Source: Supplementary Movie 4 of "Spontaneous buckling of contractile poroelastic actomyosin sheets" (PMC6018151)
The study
The authors make thin, initially homogeneous actin networks from purified proteins (no cells): 5 µM G-actin from rabbit skeletal muscle, the cross-linker fascin (280 nM) and clusters of the motor myosin II (16.7 nM), with ATP. A drop is sealed between two non-sticky surfaces so that the sheet is not attached to them or to the side walls. They test how motor activity changes the shape of such a sheet.

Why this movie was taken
It follows one sheet from the side. Spinning disc confocal imaging, shown as a maximal projection in the xz-plane: the long axis of the frame is lateral, the short axis is the vertical (z) direction. Green is actin labelled with Alexa-Fluor 488; myosin is not shown. Single panel. Chamber height 160 µm, drop 4.9 µL, initial sheet radius 3.1 mm. The printed clock runs from 0 to 15 min 29.5 s, about 5.5 s per frame; whether its zero is the moment of mixing is not stated. No scale bar is seen in the frames supplied.

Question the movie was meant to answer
How do the thickness and the side profile of the sheet change over time, if at all?

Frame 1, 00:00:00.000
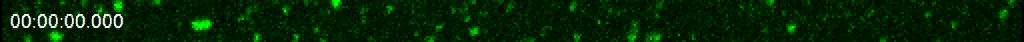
This is a contractile gel built from three proteins, with no cell around it. Actin monomers polymerize into filaments, fascin ties filaments into stiff, polarity-aligned bundles, and clusters of myosin II burn ATP to walk along them; in other reconstituted gels, fascin bundles actin first and myosin then rearranges the polar bundles (PMC3388086). Motors pulling on cross-linked filaments can generate net contraction, because the connections carry force over long distances and filaments buckle more easily than they stretch. The gel is porous, so shrinking also means squeezing water out through its mesh. At 160 µm high and about 6.2 mm across, the sheet is nearly 40 times wider than thick. With no attachment to surfaces or walls, its shape should be set largely by its own active stress, elasticity and drainage. The experiment asks whether that stress thins the sheet evenly or also bends it.

At clock zero, actin fills the imaged depth as a faint, grainy haze, with no free upper or lower boundary, no bend and no resolvable bundles; whether that depth covers the whole chamber is not stated. The sheet therefore shows no sign of contraction yet, and polymerization is probably still at an early stage. The scattered bright specks are actin-rich clumps, perhaps small aggregates or filaments gathered at myosin clusters; with myosin unseen, I cannot tell, and maximal projection exaggerates their prominence.

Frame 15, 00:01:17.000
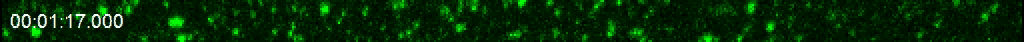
The sheet has begun to contract through its thickness. For about the first half minute its clumps only drift sideways together, slowing as they go, with no consistent change in vertical or lateral spacing. That looks like fading flow from loading the drop rather than lateral contraction. From roughly 30-40 s, clumps near the upper side move down and those near the lower side move up, while those near mid-depth shift little, so by 01:17 their vertical spacing has shrunk by nearly 30%. This opposed motion cannot be simple settling or focus drift. Probably filaments and fascin bundles have now linked widely enough for myosin to pull on the network as a whole, squeezing water out through its faces.

More clumps are visible, many entering from above and below, and no actin-free margin opens. Actin therefore probably extends beyond the imaged depth. Some clumps may also be growing as actin gathers. No bend is visible.

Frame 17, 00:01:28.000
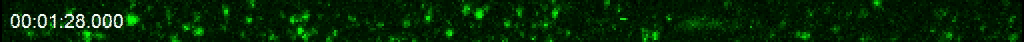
The sheet shows no clear further contraction here, because the imaged region itself seems to change. Clumps that had moved smoothly and slowly are replaced within about 5 s by a different pattern I cannot match, then replaced again. Myosin-driven contraction at the earlier pace could not rearrange a network across its full width this fast. At 01:22.5 the actin near the upper side is smeared into thin sideways streaks confined to a few depths, as expected if sample or stage moved while those planes were recorded. Repositioning of the field is the likeliest cause; a sudden slide of the unattached sheet in its fluid is possible.

The very large actin clump that appears then and is gone by 01:28 was therefore probably passing through view, rather than forming and dissolving. The network still looks sparse and unbent, with actin reaching both depth limits, so any further thinning must be judged afresh from this point.

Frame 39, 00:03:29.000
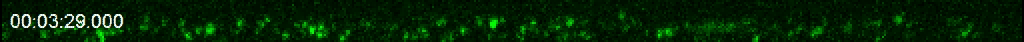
The sheet is now contracting clearly through its thickness, and its upper face has come into view. Clumps can be followed throughout, which supports a brief repositioning before 01:28. High clumps travel down furthest, mid-height ones less, and those near the lower side rise slightly, so they converge on a plane below mid-depth. Vertical distances among the clumps I can follow shrink to roughly 40%, in proportion to their separation. This suggests myosin stress compacts the full thickness fairly evenly, rather than collapsing an outer skin first.

An actin-poor margin opens above and stays nearly level, so the sheet is thinning without visible bending. The displaced fluid probably drains into this margin; the lower face is not clearly free. Convergence slows to about half its rate after about 02:30, perhaps as the denser network resists compression and drainage. Clumps also drift sideways, now opposite to the flow of the first half minute, and come to rest by about 03:20. They all move equally and their sideways spacing does not shrink, so this is more likely bulk sliding than lateral contraction.

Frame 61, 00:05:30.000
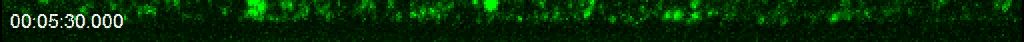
The sheet now also contracts laterally, having mainly thinned before. Around 03:30 the sideways drift reverses and then speeds up, and within about 20 s trailing clumps begin to move further than leading ones. By 04:07 clumps sit higher as a group with little change in pattern, so the imaged depth was probably reset, although an unattached sheet could also lift. This exposes a nearly level, actin-poor margin below but takes the upper face out of view, so total thickness cannot be read.

Two motions have to be separated. Sliding of the whole network accelerates, peaks around 04:40-04:50 and then slows. Shortening does not slow with it: spacings shrink by about 1% per 5.5 s at 04:07 and by more than 2.5% per 5.5 s at 05:30, adding up to roughly a quarter by then. The shortening is probably myosin drawing in the network ever faster as its connections bear more load, while the sliding may be a pull toward the distant sheet centre, free drift, or movement of the stage. Clumps slant because they move while successive depths are recorded; this is not filament alignment.

By 05:30 actin is denser and its lower edge sharper, without clear bending. The two very bright clumps at the upper limit may be actin gathering or material entering view.

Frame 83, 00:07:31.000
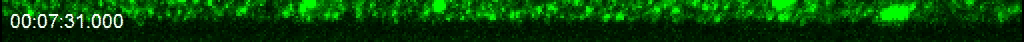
The sheet contracts laterally at its fastest here while its actin becomes denser. From 05:30 to 06:47 spacings shrink by about 3% every 5.5 s, close to 30% per minute, with only slight easing at the end. Sliding of the whole network varies independently: it surges around 05:57, nearly stops at 06:08-06:25, then resumes. During the near-stop, clumps on the two sides move toward each other, converging on a point within view, which sliding alone cannot produce. Myosin is probably pulling throughout the network as fluid drains, and the network yields much the same everywhere along this stretch.

At 06:52 and 06:58 the sheet is absent across the whole width. A dense network is back at 07:03, almost gone at 07:09, replaced by a different stretch at 07:14-07:20, and at 07:25 the stretch seen at 07:03 returns. Contraction or disassembly could not remove and restore a network this way, so the field was probably being moved to a new part of the sheet and new depths. At 07:31 the network is denser than before the gap, with a sharp, nearly level lower face, but this is not the stretch seen at 06:47, so the extra density is only partly evidence of compaction. No clear bend appears, and with the upper face hidden, total thickness remains unknown.

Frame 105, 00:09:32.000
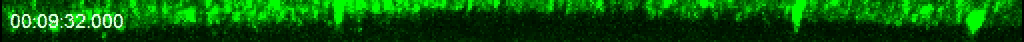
The sheet keeps shrinking laterally, and its lower face now loses its flatness for the first time. Spacings fall by nearly 30% over these two minutes, but the shortening rate halves, from about 2.2% to 1.0% per 5.5 s. Speed rises in proportion to distance along the network, as expected if myosin shortens it evenly. The point of no motion is not fixed: around 08:04-08:10 it lies within view and the leading clumps briefly move back toward the others, so some free sliding or stage movement is superimposed. Later all clumps move the same way, and the two downward-protruding clumps draw about an eighth closer between 08:31 and 09:32. The slowing may come from the denser network resisting further compaction.

From about 08:10 the lower face begins to rise along its middle stretch while the network on either side stays level or sinks, and by 09:32 this makes a shallow arch nearly a third of the imaged depth high. A depth shift would move the whole face together, so this is a real change of profile. It is probably early buckling, perhaps because contraction differs through the depth or along the radius. The companion top view of this sheet shows its free rim entering this field at about 09:10-09:37, so the bending is near the edge. Local thinning could look the same from the side, because the upper face is out of view. The protruding clumps are probably dense actin foci, though myosin's part in them is unseen.

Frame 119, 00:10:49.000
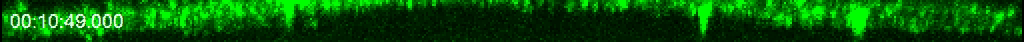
The sheet is buckling while myosin keeps shortening it laterally. The shallow arch in its lower face deepens: the middle stretch rises until only a thin fringe of actin remains at the upper depth limit, while the network at both ends still hangs well down. By 10:49 the two ends reach lower than before, and a darker gap starts to show above the actin at both ends, more clearly at the trailing one. If that gap is the upper face descending, both faces tilt together, which favours bending over the local thinning I had left open. Part of the up-and-down motion is shared across the width and comes in sudden steps, so it may be lifting or depth resets, but the growing height difference is not. The companion top view shows the rim sweeping inward through the field during this time, so some of the deepening may reflect a more strongly bent rim replacing flatter interior in the projection.

The three dense foci draw together by about 10–14%, their motion still scaling with distance, so shortening remains fairly uniform. Sideways speed falls by roughly half after 10:00, probably because the compacting, fascin-bundled network resists more. Shortening without anchorage could favour buckling; stress differences through the depth or along the radius are a plausible, unseen cause.

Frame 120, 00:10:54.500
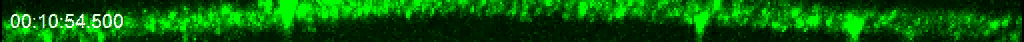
The sheet is bent into an arch: its upper face is now visible toward both ends and slopes the same way as its lower face. Around the flanks the two faces run roughly parallel, and the middle stretch, reduced to a fringe at 10:49, reappears as a substantial band of actin. That fringe was therefore mostly network cut off by the depth limit, which weakens local thinning as the cause of the arch and supports buckling. The companion top view at about 11:00 shows the raised stretch as a fold running inward from the rim, rather than a round dome. The crest still touches the upper limit, so its full thickness is not yet known.

All the actin, including the three dense foci, drops together by a similar amount within 5.5 s, with little change in the curve. Myosin stress would hardly move the whole width so evenly and suddenly; the imaged depth was probably reset, though an unattached sheet could also sink. The foci shift sideways only slightly, the trailing one most, consistent with continued slow lateral shortening, but close to what can be measured in one step.

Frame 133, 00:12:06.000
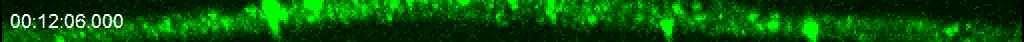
The buckled sheet keeps shortening, ever more slowly, while its arch persists. The leading and trailing foci draw about 5% closer, and the shortening rate eases from about 0.5% to 0.35% per 5.5 s by 11:55. The trailing focus still moves furthest and the leading one least, as uniform shortening predicts. Between 12:00 and 12:06 all three foci instead shift slightly together toward the trailing side and the image dims, with no jump in spacing; the field was probably starting to move, so this is not a halt in contraction. The steady slowing fits a compacted, fascin-bundled network resisting more; spent ATP or weakening motors could look the same.

After another drop of the whole sheet by 11:05, probably a depth shift or further sinking, the lower face under the crest appears to rise slightly while the trailing focus stays level. The bend may be deepening modestly, but the companion top view shows the rim retreating inward by about 70 µm in these 55 s before noon of the clock at 11:55, which carries flatter interior out of the field and could raise the projected face by itself. On the trailing flank the band keeps much the same thickness; the crest's upper face remains hidden.

The middle focus is absent around 11:33 to 11:55, then returns where its earlier motion would place it once the field begins to move. It probably left the projected volume rather than disassembling.

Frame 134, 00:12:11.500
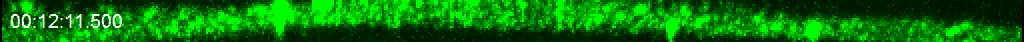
The sheet shows no measurable sudden contraction in this 5.5 s step; what changes is mainly which part of it is in view. Under the crest the lower face drops abruptly by about a quarter of the imaged depth, yet the dense foci embedded in the network stay at nearly the same height. A sinking sheet or a depth reset would have carried the foci down too. All the foci shift together slightly toward the trailing side, and their spacings stay the same within what can be measured, as expected if the field moved rather than the network.

The companion top view of this sheet shows its rim jumping toward the edge of the field between 11:55 and 12:22, so roughly 0.2 mm more of the interior enters the projection. The crest band looks thicker and brighter because of this added interior, which lies lower; polymerization or gathering by motors would be unlikely to thicken it so suddenly. The raised fold must therefore be highest near the rim and flatten inward. The band's thickness in this view now overstates the local thickness of the sheet. The arch persists, but the crest still meets the upper limit, so its full thickness remains unknown.

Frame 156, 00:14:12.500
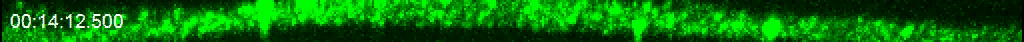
The sheet goes on shortening laterally, continuing the slow decline it was already in before the field moved. All the foci move toward the leading side, the trailing one nearly three times as far as the leading one. The gaps between leading, middle and trailing foci each shrink by about 5%. This uniform strain fits motors shortening the network throughout, toward a slow-moving point near or just beyond the leading end of the view. Speed falls by about half over the two minutes, probably as the compacted, fascin-bundled network and its drainage resist more; declining motor activity or ATP would look the same.

The arch persists without clear further deepening: the lower face under the crest and the foci on the flank keep nearly the same heights. The visible flank also keeps much the same projected thickness. Further shortening is therefore probably taken up mostly by in-plane compaction, although bending beyond the view could contribute. The crest's full thickness remains hidden.

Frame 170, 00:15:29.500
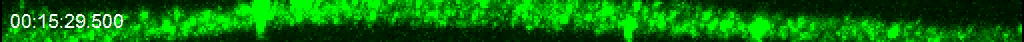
The arch is now holding its shape while the network still shortens, ever more slowly. The three dense foci keep moving toward the leading side, the trailing one about three times as far as the leading one or more. The gaps between them shrink by only about 1.5%, roughly half the earlier rate per minute, and motion fades further in the last half minute. Clumps near the leading end hardly move. Myosin stress is probably still acting on the whole network, increasingly opposed by compacted, fascin-bundled actin and slow drainage. Fading motor activity could also contribute; shortening has not yet reached zero, so a final balance is not shown.

The lower face under the crest and the foci on the flank keep nearly the same heights, and the flank band keeps its projected thickness, so bending has essentially stalled. Overall, the sheet first compacted through its thickness, then shortened laterally and buckled near its rim into an arch with both faces curved on its flanks. The crest's full thickness was never seen, so its final thinning cannot be measured.

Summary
Fascin-linked actin bundles form a porous gel, which myosin II clusters pull inward using ATP while fluid drains out. The haze at 00:00 showed no contraction. From about 00:30-00:40 the sheet compacted vertically, and clumps converged from above and below until an actin-poor margin opened by 03:29. From about 03:50, lateral contraction set in and accelerated, peaked near 30% per minute around 05:50-06:20, then declined smoothly to about 1% per minute by the end; the spurts and stops in sideways motion are whole-network sliding or field shifts, because spacing kept shrinking through them. The lower face was nearly level at 07:31, began arching from about 08:10, and from 10:54 both faces curved together on the flanks, so the sheet had buckled. Lateral spacing between the outer dense foci fell by about a fifth from 09:32 to 15:29. By the end the arch held steady while shortening faded. The likely driver is myosin stress shortening an unanchored sheet, against rising network stiffness and slow drainage; declining motor activity could also slow it. The field moved to other parts of the sheet around 01:22, 06:52-07:25 and 12:06-12:11, and depth probably shifted at other times, so abrupt changes there are not counted as contraction.

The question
The movie answers partly: clearly for profile, incompletely for thickness. The sheet thins first while staying nearly level: from 01:28 to 03:29, vertical spacing among trackable clumps fell to roughly 40%, after a loss of nearly 30% before 01:17. Its profile then changes from flat to arched. The lower face is clearly arched by 09:32, the arch deepens by 10:49, and afterwards both faces slope together on the flanks, which supports buckling over local thinning. Projected flank thickness then changes little. Absolute thickness cannot be followed throughout, because the imaged depth is too shallow, apparently shifts, and cuts off the crest's upper face, and because projection through a curved sheet widens the band. The apparent thickening at 12:11 came from more interior entering view. By the companion top view's scale bar the field spans about 0.63 mm, a tenth of the sheet, and lies at the rim from about 09:37. There the arch is a fold running inward from the edge and flattening toward the interior; the number of folds around the rim is not seen.

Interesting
1. Vertical compaction precedes clear lateral contraction. Drainage may set this order, since fluid escapes sooner across the thin dimension. Moderately sure of the order, less of the cause. Test: vary chamber height and mesh size, and track fluid with inert beads.

2. Sideways speed rises roughly with distance along the sheet, so strain is fairly uniform locally even after bending stalls, and at 06:08-06:25 clumps converge from both sides. Myosin may shorten the whole network rather than only its edge. Fairly sure of the pattern within this field, which cannot show whether contraction began at the rim; the slowing could be stiffening, drainage or motor decline. Test: map velocity across the full sheet, add ATP late, and inactivate blebbistatin locally with light to restore contraction there.

3. Dense actin foci persist for minutes and protrude from the lower face, moving with the network. They may be myosin-gathered asters or aggregates caught in the gel. Sure they move with it, unsure of their origin or any role in bending. Test: label myosin, vary motor cluster size, and compare buckling in sheets with few foci.

